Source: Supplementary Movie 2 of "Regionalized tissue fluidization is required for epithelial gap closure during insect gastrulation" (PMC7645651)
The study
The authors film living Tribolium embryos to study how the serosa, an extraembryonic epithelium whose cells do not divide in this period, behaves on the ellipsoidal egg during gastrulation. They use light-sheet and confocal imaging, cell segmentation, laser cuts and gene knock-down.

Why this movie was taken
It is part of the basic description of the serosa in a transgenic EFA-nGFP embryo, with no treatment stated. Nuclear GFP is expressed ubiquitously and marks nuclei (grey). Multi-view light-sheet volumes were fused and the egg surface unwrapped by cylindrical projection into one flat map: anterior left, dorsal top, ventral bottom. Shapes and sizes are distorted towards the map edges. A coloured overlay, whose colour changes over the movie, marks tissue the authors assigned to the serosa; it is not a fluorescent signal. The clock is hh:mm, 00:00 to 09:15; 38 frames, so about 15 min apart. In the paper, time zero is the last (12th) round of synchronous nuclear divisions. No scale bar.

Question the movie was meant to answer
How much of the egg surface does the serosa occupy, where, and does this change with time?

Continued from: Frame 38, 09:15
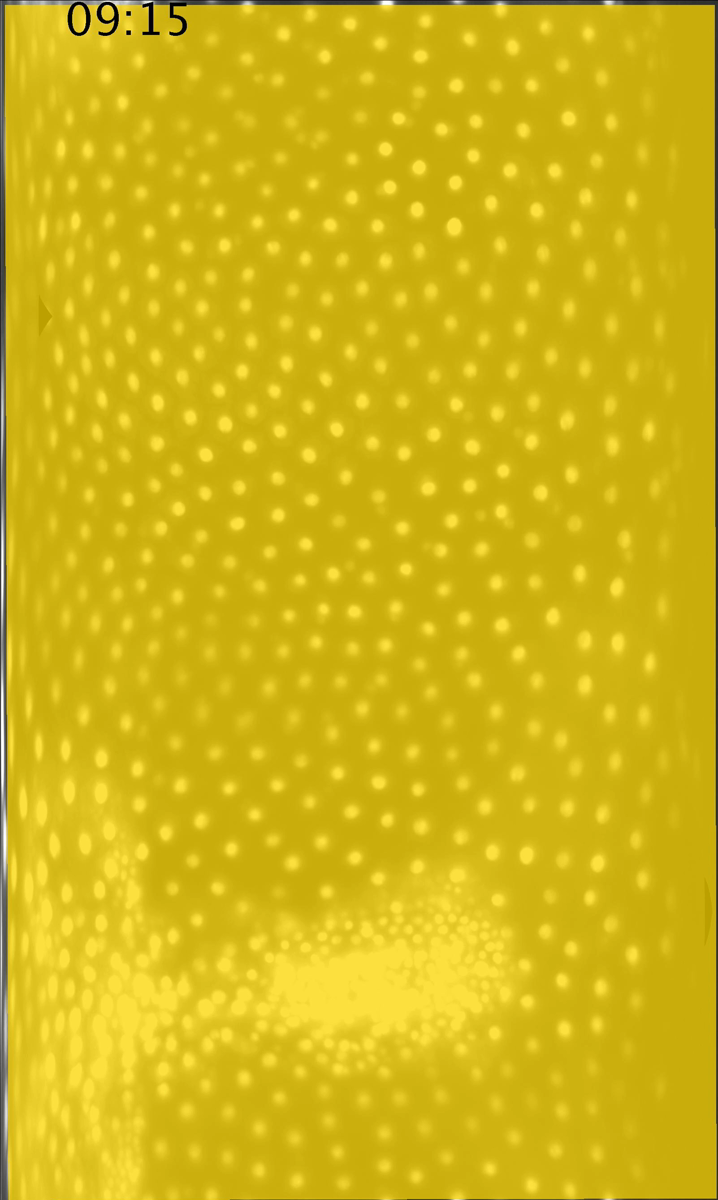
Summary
The Tribolium blastoderm splits into a non-dividing serosa and a dividing germ rudiment, and the serosa then covers the embryo as the embryo folds inward. At 00:00 one sheet of nuclei covers the mapped egg, but dorsal and anterior nuclei are already larger and sparser than lateral ones. By 00:45–01:15 serosal nuclei occupy the anterior and dorsal side, while rudiment nuclei divide and become small and crowded. Between 01:30 and 02:30 posterior-ventral tissue leaves the surface and a ventral groove forms in a strip that divides later than its flanks, starting gastrulation. The dorsal serosal edge reaches the posterior pole by 03:30 and wraps onto the ventral side by 04:30, as rudiment tissue and head lobes sink. The posterior rim and lateral edges then converge on a nearly fixed anterior border, and the window closes between the head lobes at about 08:45. Serosal nuclei stay single and move apart dorsally, so flattening and spreading probably supply most of the area, with some reassignment at the border. Pulling by the embryo, active spreading and a contractile rim could all contribute; an actin cable at the border is known from other work (PMC6794076), but nuclei cannot separate these causes.

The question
The movie answers this clearly for location and direction of change, and partly for amount. The serosa begins as an anterior cap with a dorsal lobe, nearly two-fifths of the map at 00:45. It reaches somewhat under half at 02:30, roughly two-thirds at 03:45, nearly four-fifths at 04:30, about 96% at 06:45 and essentially all from 08:45 to 09:15. Growth runs dorsally to the posterior pole, then ventrally and forward. The 02:30, 04:30, 06:45 and 09:15 frames show this best. These shares come from a distorted projection with hand-like outlines, two of which (06:30 and 07:15) repeat earlier ones, so true areas need correction for egg shape. At 00:00–00:30 no serosa is assigned.

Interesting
First, the serosa spreads unevenly. Spacing between dorsal nuclei rises nearly 1.8-fold by 04:30, about threefold in area per nucleus, and levels off around 06:00 at about twofold, whereas anterior-ventral serosal nuclei beside the window loosen by only about a fifth by 04:30 and stay crowded there through closure. Rim cells may rearrange or resist stretch; the study's LifeAct movie shows tracked cells leaving the edge. I am fairly sure of the pattern, despite embryonic nuclei showing through. Membrane-labelled cell tracking and laser cuts would test the cause.

Second, the anterior-ventral border hardly moves until about 07:00–08:00, while the posterior rim travels far. Other work shows integrin-dependent anchoring of the anterior blastoderm to the inner eggshell in Tribolium (PMC6794076), with anteroventral cells staying attached during gastrulation (PMC13569860). The asymmetry is clear; that anchoring causes it here is my inference, since forces may also balance there. Knocking down the integrin or cutting tissue beside the border would test it.

Third, a recognisable dorsal group of serosal nuclei shifts posteriorly by about a third of the map between 02:30 and 06:45, pauses, then drifts back by about a twentieth from around 08:15. The return starts before the window seals and lateral-posterior nuclei move the opposite way, so release of tension at sealing cannot be the whole cause; turning of the serosa or egg contents may carry the cells. I am confident of the drift, not its cause. Tracking serosa, yolk and eggshell together, and blocking closure, would separate these.

